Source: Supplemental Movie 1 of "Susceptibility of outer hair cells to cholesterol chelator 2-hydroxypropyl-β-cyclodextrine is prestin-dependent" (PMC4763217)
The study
The authors ask how 2-hydroxypropyl-β-cyclodextrin (HPβCD), a cholesterol chelator used to treat Niemann-Pick type C1 disease and reported to be toxic to hearing, acts on mouse outer hair cells (OHCs), and whether the OHC motor protein prestin has a part in this. They compare wild-type and prestin-knockout mice, in the animal and in dissected tissue.

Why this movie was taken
It is the recording of single isolated cells; other movies in the set film whole dissected sense organs. OHCs from a prestin wild-type mouse were placed on a glass-bottom dish, and HPβCD was added to a final 1 mM at t = 0. Single panel, greyscale light microscopy; no fluorescent marker is mentioned, so no colour reports cholesterol or prestin. Frames are 4 s apart; the printed clock (min:s) runs from 00:00 to 05:48. Scale bar 5 µm (black bar, lower left). The paper does not identify the other small objects in view. No untreated control is shown in this file.

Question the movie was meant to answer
Does the appearance of isolated wild-type OHCs change after HPβCD is added, and if so, how and when?

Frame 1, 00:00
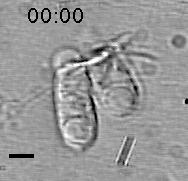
These outer hair cells (OHCs) are the cochlea's amplifiers. In the organ of Corti, deflection of the apical stereocilia gates transduction current. The resulting voltage change drives prestin, packed densely in the lateral membrane, to change its area, so the cell shortens and lengthens. Turgor pressure and a spectrin-actin cortex keep the cell a stiff cylinder. In other work, membrane cholesterol tunes prestin's voltage dependence and distribution, so extracting it with HPβCD could disturb both motor and membrane; this movie can show only the effect on form.

At time zero the better-focused cell still looks like an intact OHC. It is about 17 µm long with smooth, sharply refracting side walls, a round nucleus at its closed base and a flat apex, where the bright band is probably the cuticular plate with its junctional rim or hair bundle. A second, fainter cell with a large round nucleus joins it near the apex, probably held by remnants of the reticular lamina.

The first cell is not pristine: a pale dome already bulges beyond its apical plate, probably a membrane bleb from dissociation. HPβCD has only just been added, so this is best treated as the baseline, with later swelling, blebbing or loss of wall contrast judged against it.

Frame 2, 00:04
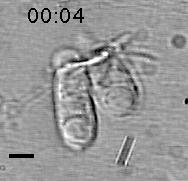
Four seconds after HPβCD was added, neither OHC has visibly responded. The better-focused cell keeps its length, its smooth refracting side walls and its basal nucleus, so its cortex and turgor still hold the cylinder. The dome beyond its apex is about the same size, which fits a bleb that predates the drug. The fine cytoplasmic texture differs slightly, but no more than small organelle movements or a slight focus change would produce.

This is no surprise: the drug must first mix through the dish, and in other cells millimolar cyclodextrins usually take minutes to remove much membrane cholesterol. Early extraction could also be under way without altering form.

One refinement to the earlier note: the bright apical band continues past the first cell's side wall toward the second cell's apex, so it is probably more than one cuticular plate, perhaps including a strip of reticular lamina joining both cells.

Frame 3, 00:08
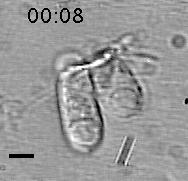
The two OHCs are being carried passively as one unit, with no visible response to HPβCD yet. Both shift by about 1 µm while a thin strand running away from the better-focused cell shifts only about a quarter as far, so the cells really moved relative to their surroundings and are not firmly stuck to the glass. The better-focused cell's base travels a little farther than the shared apical band, so the pair swings slightly about its apical end. Residual flow from adding the drug is the likely push, though the movie cannot prove that.

This is not electromotility: prestin would change the cell's length and width, and both hold within measuring error, as do the smooth side walls and basal nucleus. Moving together without a clear change in spacing supports a physical link at the apices, probably reticular lamina remnants. The pale apical dome looks slightly different, but tilt or a small shift of focus, which the strand's altered edges also suggest, could explain that, so it is not evidence of bleb growth or shrinkage.

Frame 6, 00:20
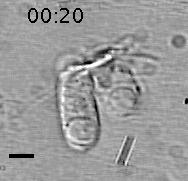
The OHC pair is still being turned passively, and neither cell shows a clear response to HPβCD. Over these 12 s the better-focused cell's base swings steadily back by less than 1 µm while its apical end hardly moves, consistent with a pivot at the shared apical band. The cells probably also roll slightly: the neighbour's lower boundary fades, while the first cell's nucleus becomes a clean circle with a central spot, perhaps a nucleolus, and a dark granule sharpens beside it. A small change of focus may contribute.

The first cell looks about 2% shorter with no measurable narrowing, which tilt could produce, so I would not call it prestin-driven motion or volume loss. Its side walls still refract strongly and no new bleb has formed, suggesting the cortex and turgor hold. The older apical dome looks paler without clearly shrinking, and the rounded lobe between the cells, already faintly present, is merely better defined.

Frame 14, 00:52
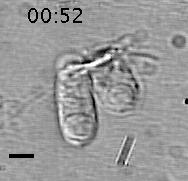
The OHC pair mostly holds still until about 00:40, then shifts noticeably within roughly 10 s, most simply because the cells tilt and roll again about their shared apical attachment. The better-focused cell's base draws toward its apex by about 0.7 µm, its nucleus moves with it, and the granule beside the nucleus fades from view. Meanwhile the neighbour's lower contour and nucleus become clearer, and the lobe between the cells loses its separate outline. Changes in both cells at once suggest movement of the linked pair, though a small focus shift cannot be excluded.

Real shortening or early rounding of the neighbour remains possible. The first cell looks about 4% shorter without clear widening, which a tilt could produce, so neither prestin-driven contraction nor swelling is established.

The older apical dome is better outlined and perhaps slightly taller, making it worth watching as a possible growing bleb. The side walls remain smooth and refractile, so the cortex and turgor still appear to hold the cylinder; gradual cholesterol loss would be invisible here.

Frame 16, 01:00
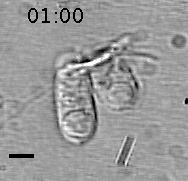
The two OHCs keep drawing toward their shared apical band, in steady steps rather than one jump. The better-focused cell's base moves apically by about 0.2 µm in each 4 s and its nucleus rises with it, while the neighbour's lower margin retreats by a similar or slightly larger amount. The apical band hardly moves, so the first cell looks about 0.3-0.4 µm shorter. It also begins to look broader, by about 0.2-0.3 µm in its middle and apical thirds. Tilt would shorten the cell's image without broadening it, so early rounding is now plausible, although this widening is close to measuring error and a roll could add to it. The slow drift gives no sign of prestin.

The first cell's nuclear outline sharpens and looks slightly uneven, its cytoplasm looks more granular, and the edge of the lobe between the cells returns, all possible with a small roll. The apical dome is fainter and has not clearly grown, which weakens my earlier suspicion of bleb growth. The side walls remain smooth and refractile, so any change of form at one minute is slight and cannot yet be credited to HPβCD.

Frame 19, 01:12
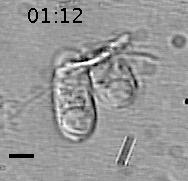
The better-focused OHC keeps becoming slightly shorter and broader. Over 12 s its base moves apically by about 0.6 µm, its nucleus travels with it, and its free side wall bows outward by roughly 0.3-0.4 µm, all in small steps in one direction. The mid-cell width reaches about 8.1 µm. Tilt alone would shorten a cylinder without broadening it, so a real change of form is now more likely, though a small focus shift could contribute.

Early rounding is a plausible reading. Water entry, weakening of the cortex, or poorer membrane-cortex coupling after cholesterol loss could each cause it; so could decline of an already stressed cell. Slow, steady change gives no specific sign of prestin.

The neighbour's lower margin also retreats, while the lobe between the cells now merges into a rounder outline reaching the first cell's wall. The older apical dome is broader and clearer, perhaps by growth, perhaps by focus. The first cell's walls remain sharply refractile, with only a small kink beside its neighbour, so neither lysis nor new blebbing is evident.

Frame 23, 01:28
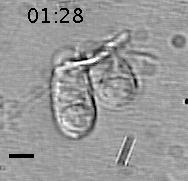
The better-focused OHC continues to shorten slowly, now more independently of its neighbour. Its base moves about 0.4-0.5 µm closer to an almost stationary apical band, and its nucleus moves up with it, mostly in one step by 01:20. The free side wall lies slightly farther out, by 0.3 µm at most. The neighbour's lower margin stays about where it was, which weakens tilting of the pair as a whole. A real change in the first cell's form is therefore more likely, although it could still tilt alone. Mild rounding from water entry or a loosening cortex remains plausible, and no control separates drug from dissociation stress.

The older apical dome gains a narrower, clearer edge, and small bright bumps appear beside it on the outer face of the band. These could be young membrane blebs or parts of the hair bundle coming into focus. The neighbour's outline is now one pear-shaped contour running up to the shared band. Both cells still hold refractile margins, so neither has visibly lysed.

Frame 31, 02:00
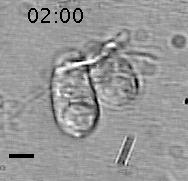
The better-focused OHC is now rounding mainly by widening around its nucleus. Its base rises only about 0.2 µm, but its wall facing the neighbour bulges outward by roughly 0.6 µm at nuclear level while its free wall stays put. Near the apex the cell stays narrow, perhaps because the cuticular plate braces it. Swelling or a yielding lateral cortex could explain this, and tilt alone fits less well. Drug effect and decline after dissociation still cannot be separated.

By 01:40 a straight dark line replaces the arched upper border of the nucleus and persists, with bright granules gathering above it. Organelles may be rearranging as the cell widens, though a new focal level through the nucleus could contribute.

The neighbour's outline becomes rounder, and in the last 4 s the apical band on its side thins and kinks, perhaps as the junctional strip bends. The small bumps outside the band come and go, so my suggestion of young blebs is weakened. The older dome persists without clear growth, and neither cell has visibly lysed.

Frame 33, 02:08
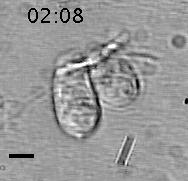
The widening of the better-focused OHC pauses. Its two side walls move together toward the neighbour by about 0.3-0.4 µm at nuclear level, and the neighbour's outer wall moves the same way by roughly 0.2 µm. With the rod fixed, this is mostly passive swinging or rolling of the linked pair. Length and width hold within measuring error, so neither swelling nor prestin-driven shortening progresses here.

The cell's interior changes more. The straight dark line above the nucleus breaks into short streaks, the bright granules there disappear and the nuclear outline becomes hard to trace. A slight roll could do this, as could organelles shifting in a less ordered cytoplasm; nuclear breakdown cannot be inferred. The line was therefore less stable than I implied.

The apical band between the cells looks fuller and less kinked, which weakens my suggestion of a lasting junctional bend. The neighbour stays rounded. Both cells keep refractile margins, so neither shows lysis or definite new blebbing.

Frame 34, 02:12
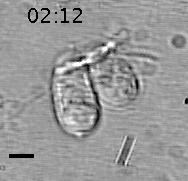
The linked OHC pair mainly swings back, partly reversing the last movement, so this is still passive motion rather than a new step in rounding. The better-focused cell's free wall, its junction with the neighbour and the apical band all shift about 0.3 µm away from the neighbour, while the rod stays fixed. Its base rises slightly along with the band, so its length holds; any extra width at mid-cell is too small to call swelling.

The straight dark line above the nucleus returns, which supports a roll or focal change as the reason it broke up and argues against lasting organelle disorder.

The clearest change is at the neighbour's end of the apical band. The pale extension there now appears as a small rounded, hooked outline beyond the bright band. It could be a membrane bleb, a loosened strip of reticular lamina or part of a hair bundle turned into view, and one frame cannot decide. Both cells keep refractile margins, so neither has visibly lysed.

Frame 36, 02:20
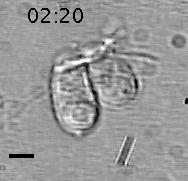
The linked OHC pair keeps drifting passively, with no new step in rounding. Over these 8 s the better-focused cell's walls, base and apex move about 0.3 µm together, and the neighbour's outer wall moves the same way, while the rod stays fixed. The first cell keeps its length and width within measuring error, so there is neither measurable swelling nor prestin-like shortening.

A round, concentric outline with a central spot, probably the nucleus and perhaps a nucleolus, reappears below the straight dark line. This supports a roll or focal change as the cause of its earlier fading. It also corrects my earlier reading: the line need not have replaced the nuclear border and may be a separate structure just above it.

The neighbour's end of the apical band moves farther, about 0.7 µm, so the band steepens beyond the junction. The hooked outline there opens into a fainter, broader shape. A growing bleb is possible, but a turning flap of membrane or reticular lamina fits as well. Both cells' margins still refract, so neither has visibly lysed.

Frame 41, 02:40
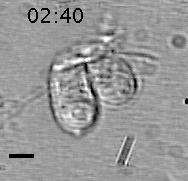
The linked OHCs change little in their bodies over these 20 s; the activity is at their shared apical end. The better-focused cell keeps its length, and any widening around its nucleus is at most about 0.3 µm, near measuring error. Both cells shift slightly together, so rounding remains stalled and nothing resembles prestin-driven shortening.

Beyond the apical band, the first cell's pale dome gradually loses its separate edge. It now lies under a long, faint contour reaching toward the neighbour's end. From about 02:32 the pale extension there stands farther out, by roughly 1 µm, and stays there while its hooked edge fades. Membrane lifting off the apical surface, where the cortex no longer holds it, could produce this. So could a loose sheet of reticular lamina or a hair bundle turning into view; the blurred edges do not establish bleb growth.

The line above the nucleus breaks up briefly at 02:28, then returns slightly arched, again suggesting roll or focus. Both cells' refractile margins argue against lysis.

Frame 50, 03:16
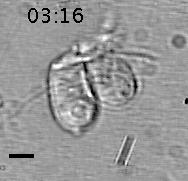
The better-focused OHC stays almost stable in length over these 36 s, with the clearest change at its apex. The flank of its apical dome sharpens step by step from about 02:56 into a nearly straight edge continuous with the free side wall. This strengthens the case for a membrane bulge belonging to this cell rather than loose debris, perhaps lifted where the cortex no longer holds it. Its height does not clearly increase, so roll or focus may simply have revealed an existing edge. A bright bump beside it comes and goes and is not evidence of a new bleb.

The nucleus rises by about 0.6 µm while the base rises about half as far, so organelles may be shifting within the cell, though a roll could add to this. A curved border now encloses the nucleus where the dark line lay; my suggestion of a separate structure is weakened. The apical third now broadens by about 0.3 µm, from roughly 8.1 to 8.4 µm, and mid-cell by about 0.2 µm, while the nuclear region does not, so rounding may be spreading toward the stiffer apical end, although such sizes are near measuring error. The neighbour holds its rounded form. Both margins still refract, so neither lysis nor a clear drug-specific change is visible.

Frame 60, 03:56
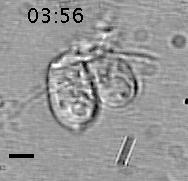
The better-focused OHC resumes slow rounding after a pause of only some 10-15 s, and the change is spread through the rest of the interval. Its base rises by roughly 0.6 µm against a nearly still apical band, and about half of the lost length has gone by 03:36. Its wall facing the neighbour bows outward by about 0.3-0.4 µm above the nucleus while the free wall beside it moves only about 0.1 µm. Shortening with widening fits relaxation of a cylinder towards a sphere, through water entry or a yielding spectrin-actin cortex; tilt alone explains it less well. The slow, lasting change is unlike voltage-driven prestin motion.

The bright inner edge of the bowing wall thins from 03:44 and breaks into fragments by 03:56, while its dark outline persists. The wall's new curvature could cause this, as could cytoplasm diluted by swelling. Coarser granules spread above the nucleus, suggesting organelle rearrangement, though focus may contribute.

The neighbour's basal contour and probable nuclear border become clearer, with little size change. The apical dome does not visibly grow, and neither cell has lysed. Drug action still cannot be separated from dissociation stress.

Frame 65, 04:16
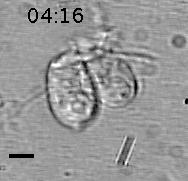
The better-focused OHC largely pauses in its rounding, holding the shorter, broader form it had reached. Over these 20 s its base rises and its free wall moves outward by no more than about 0.2-0.3 µm each, close to measuring error. The cell does not spring back, so the earlier change looks more like a lasting rearrangement of cortex or volume than reversible prestin motion.

The wall facing the neighbour again has a smoother, continuous dark outline, with bright stretches along its inner edge. The fragmentation at 03:56 was therefore probably optical or a slight roll, not progressive wall damage. The nucleus and the arched border above it clear again while granules change from frame to frame, so lasting organelle rearrangement is less certain than I suggested.

The bright apical band thins in its middle, but the dome's flank keeps its position, giving no evidence of bleb growth. The loose strand beyond the apices shifts in the last frame, probably drifting. Neither cell has visibly lysed.

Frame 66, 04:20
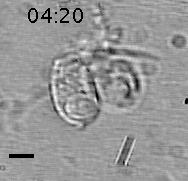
Both OHCs change abruptly in appearance within 4 s, but most simply because the focal level shifts, not because the cells respond. A thin strand ending well away from the pair, the filament beside the apices and a small ring near the neighbour all change their edge contrast in the same step with little displacement. A sudden lift of this whole linked group from the glass would look similar. The rod stays sharp, but it has not altered at any event and may not lie in the plane of the specimen, so it cannot rule refocusing out.

The better-focused cell's free wall seems to move inward by roughly 0.7 µm, gaining a broad bright inner edge, while the wall facing the neighbour loses its dark outline except along a short stretch. The bright apical band also breaks up. At a new optical level these are apparent changes, so the cell's narrowing is neither loss of volume nor electromotility, and its earlier widths no longer compare directly.

A large round outline, probably the nuclear envelope at another level, now stands out at the base; this is not evidence of nuclear swelling. The cell margins persist, so neither cell has visibly lysed.

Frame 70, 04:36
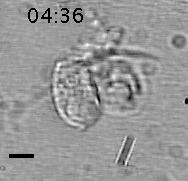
The OHC pair looks steady until 04:28 and then begins to move, while the better-focused cell starts to lose edge contrast. This cell's free wall, apical corner and base shift by about 0.3-0.5 µm, and the neighbour's basal contour and nuclear border by about 0.5 µm in the same direction. The filament beside the apices stays still, so this is movement of the linked cells without new rounding or prestin-like shortening. The new optical level reached at 04:20 persists.

From 04:28 to 04:36 the bright rim along the first cell's free side and base weakens by nearly a fifth, while the strand and filament outside the cells keep their contrast. The fading therefore belongs to the cell. It could be tilting or lifting as it moves, or its cytoplasm could be coming closer to the medium in refractive index as water enters or contents leak.

The large round nuclear outline fades from 04:32 and granules now fill that region. A roll most simply explains this; nuclear breakdown cannot be inferred. The apical dome loses its sharp outline, with a fainter, higher contour beyond it: possibly a bleb seen at another level, not proven growth. Both cells keep continuous outer margins, so neither has visibly lysed.

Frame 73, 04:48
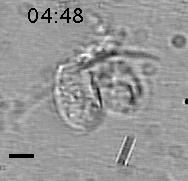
The better-focused OHC loses edge contrast quickly around its free side and base, the main event of these 12 s. The rim weakens by about a third and its dark outline softens, while the strand and filament outside the cells stay equally clear. Diluted cytoplasm behind a leaky or weakened membrane could cause this. The cell is also moving, though, so tilting or lifting out of focus is an equally good reading, and the margin stays continuous, so lysis is not shown.

Both cells move basally together: the first cell's apical corner by about 0.6 µm, its base by about 0.3 µm and the neighbour's base by about 0.5 µm. The far end of the apical band moves only about 0.3 µm, so the pair most simply swings about that attachment. The band between them slants more steeply and by 04:44 forms a continuous oblique strip. There is no clear widening or prestin-like shortening.

At the first cell's base, on the neighbour's side, a smooth, nearly granule-free crescent becomes rounder and clearer. Membrane separating from a weakened cortex could produce this, but so could a wall seen at another tilt. The higher contour beyond the apical dome fades, weakening my suggestion of a bleb there. The looped strand outside the apices disperses into small bright bodies near the band, probably loose membrane or debris shifting.

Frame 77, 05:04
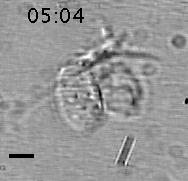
The better-focused OHC's rim keeps fading more slowly and approaches a low, steady level, and the neighbour's outer wall now begins to fade too. The first cell's free margin loses about another quarter of its contrast, most of it by 04:56, and its dark outline blurs, while the strand and filament outside the cells stay clear. Leakage or water entry through a weakened membrane could bring the cytoplasm's refractive index closer to the medium's. Both cells are still moving, however, so a pair tilting or lifting out of focus could look similar. A margin can still be traced, so lysis is not established, and the drug's role remains unproven without a control.

The apical corner moves basally by about 0.5 µm while the base moves about 0.2 µm, without clear widening, so this is not clear swelling or prestin-driven shortening. The smooth basal crescent becomes less distinct, which weakens membrane separation there. Coarse granules replace finer ones, perhaps through roll.

The neighbour's basal contour moves about 0.5 µm farther from the apical band, possibly mild swelling or tilt. A faint arch reappears over the first cell's apex, but shows no definite bleb growth.

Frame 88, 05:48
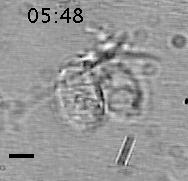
The better-focused OHC ends the movie in its shorter, rounder form, without further measurable shortening, swelling or rupture. Movement of the pair dies away by about 05:20, and both cells then hold their positions. The bright rim along the first cell's free side and base stays at the low contrast it had already reached, and the neighbour's outer wall weakens only slightly, by about 05:08. The earlier loss of contrast is therefore lasting rather than a brief swing. Lasting dilution of the cytoplasm or a poorly refracting wall would fit, but so would a cell that came to rest tilted or raised.

Its granules become finer and less distinct, whereas the neighbour's probable nuclear border clears from 05:12; a small roll could cause both. The strand outside the apices swings while its lower end stays by the band, so it is probably an attached membrane or lamina remnant, not free debris.

From about 17 µm long at the start, the first cell now appears roughly 12 µm long, but the focal step at 04:20, the tilt and the faint base make this figure uncertain. It rounded gradually without visible lysis or definite bleb growth; without an untreated control, HPβCD cannot be named as the cause.

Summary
OHCs amplify sound because prestin changes the area of their lateral membrane, while turgor and a spectrin-actin cortex keep each cell a stiff cylinder. Here two OHCs, joined at their apices, gradually lose that form after HPβCD addition. Until about 00:44 the better-focused cell is mostly swung or rolled passively, and its apparent length falls only from 17.2 to 16.5 µm without widening. It then shortens steadily to about 14.8 µm by 01:28 while its middle broadens from about 7.4 to 8.5 µm. The neighbour draws toward its apex over the same period and looks rounder by 02:00. Length then holds at about 14.5-14.8 µm until near 03:28, while the apical third broadens slowly, and falls to about 14.1 µm by 04:16. At 04:20 the whole linked scene changes appearance, most simply a focal shift. From 04:28 to about 05:04 the cells move again and the first cell's rim loses more than half its contrast, then stays faint. Slow, lasting change is unlike prestin's rapid, reversible motion. Water entry or a yielding cortex is plausible; no bursting is seen.

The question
Yes, appearance changes, but the movie answers the question only partly. Compared with 00:00, the better-focused cell is slightly shorter at 01:00, clearly broader around its nucleus at 02:12, and shorter and rounder still at 04:16, about 18% shorter and 20% wider. Rounding becomes convincing between about one and one and a half minutes; contrast loss comes between about 04:28 and 05:04. Tilt, and the focal step at 04:20, make later sizes hard to compare, so the final length of roughly 12 µm is uncertain. The sharp rod is no guide to focus, because it never changes. With two linked cells, an existing apical dome and no untreated control, the movie cannot separate HPβCD from dissociation stress, or show cholesterol loss, a role for prestin, or cell death.

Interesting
First, the cell may round with only modest swelling. If it is round in cross-section, its outline at 04:16 encloses about 10% more volume than at 00:00, with nearly the same surface area. A fixed amount of membrane taking in some water would do this, with or without a softened cortex. Confidence is low, because depth is unknown and edge error is about as large; three-dimensional imaging of a membrane dye, with and without osmotic support, would test it.

Second, edge contrast fades after rounding is largely complete, while structures outside the cells stay clear. The membrane may have become leaky, letting cytoplasm dilute, so absence of bursting does not mean the cells survived. A review of other work says cyclodextrin often kills isolated OHCs quickly, with membrane rupture [PMC8181405]. Confidence is low, since the fading coincides with movement and lifting could look similar; propidium iodide or loss of preloaded calcein, with focal stacks, would decide.

Third, early widening is greatest around the nucleus and mid-cell, while the apical third lags until about 02:00 and then nearly catches up by 04:16. The cuticular plate and junctions may delay deformation rather than prevent it. Confidence is moderate for the pattern, low for the cause. Actin, spectrin and cholesterol imaging, with treated and untreated wild-type and prestin-knockout cells, would test it.

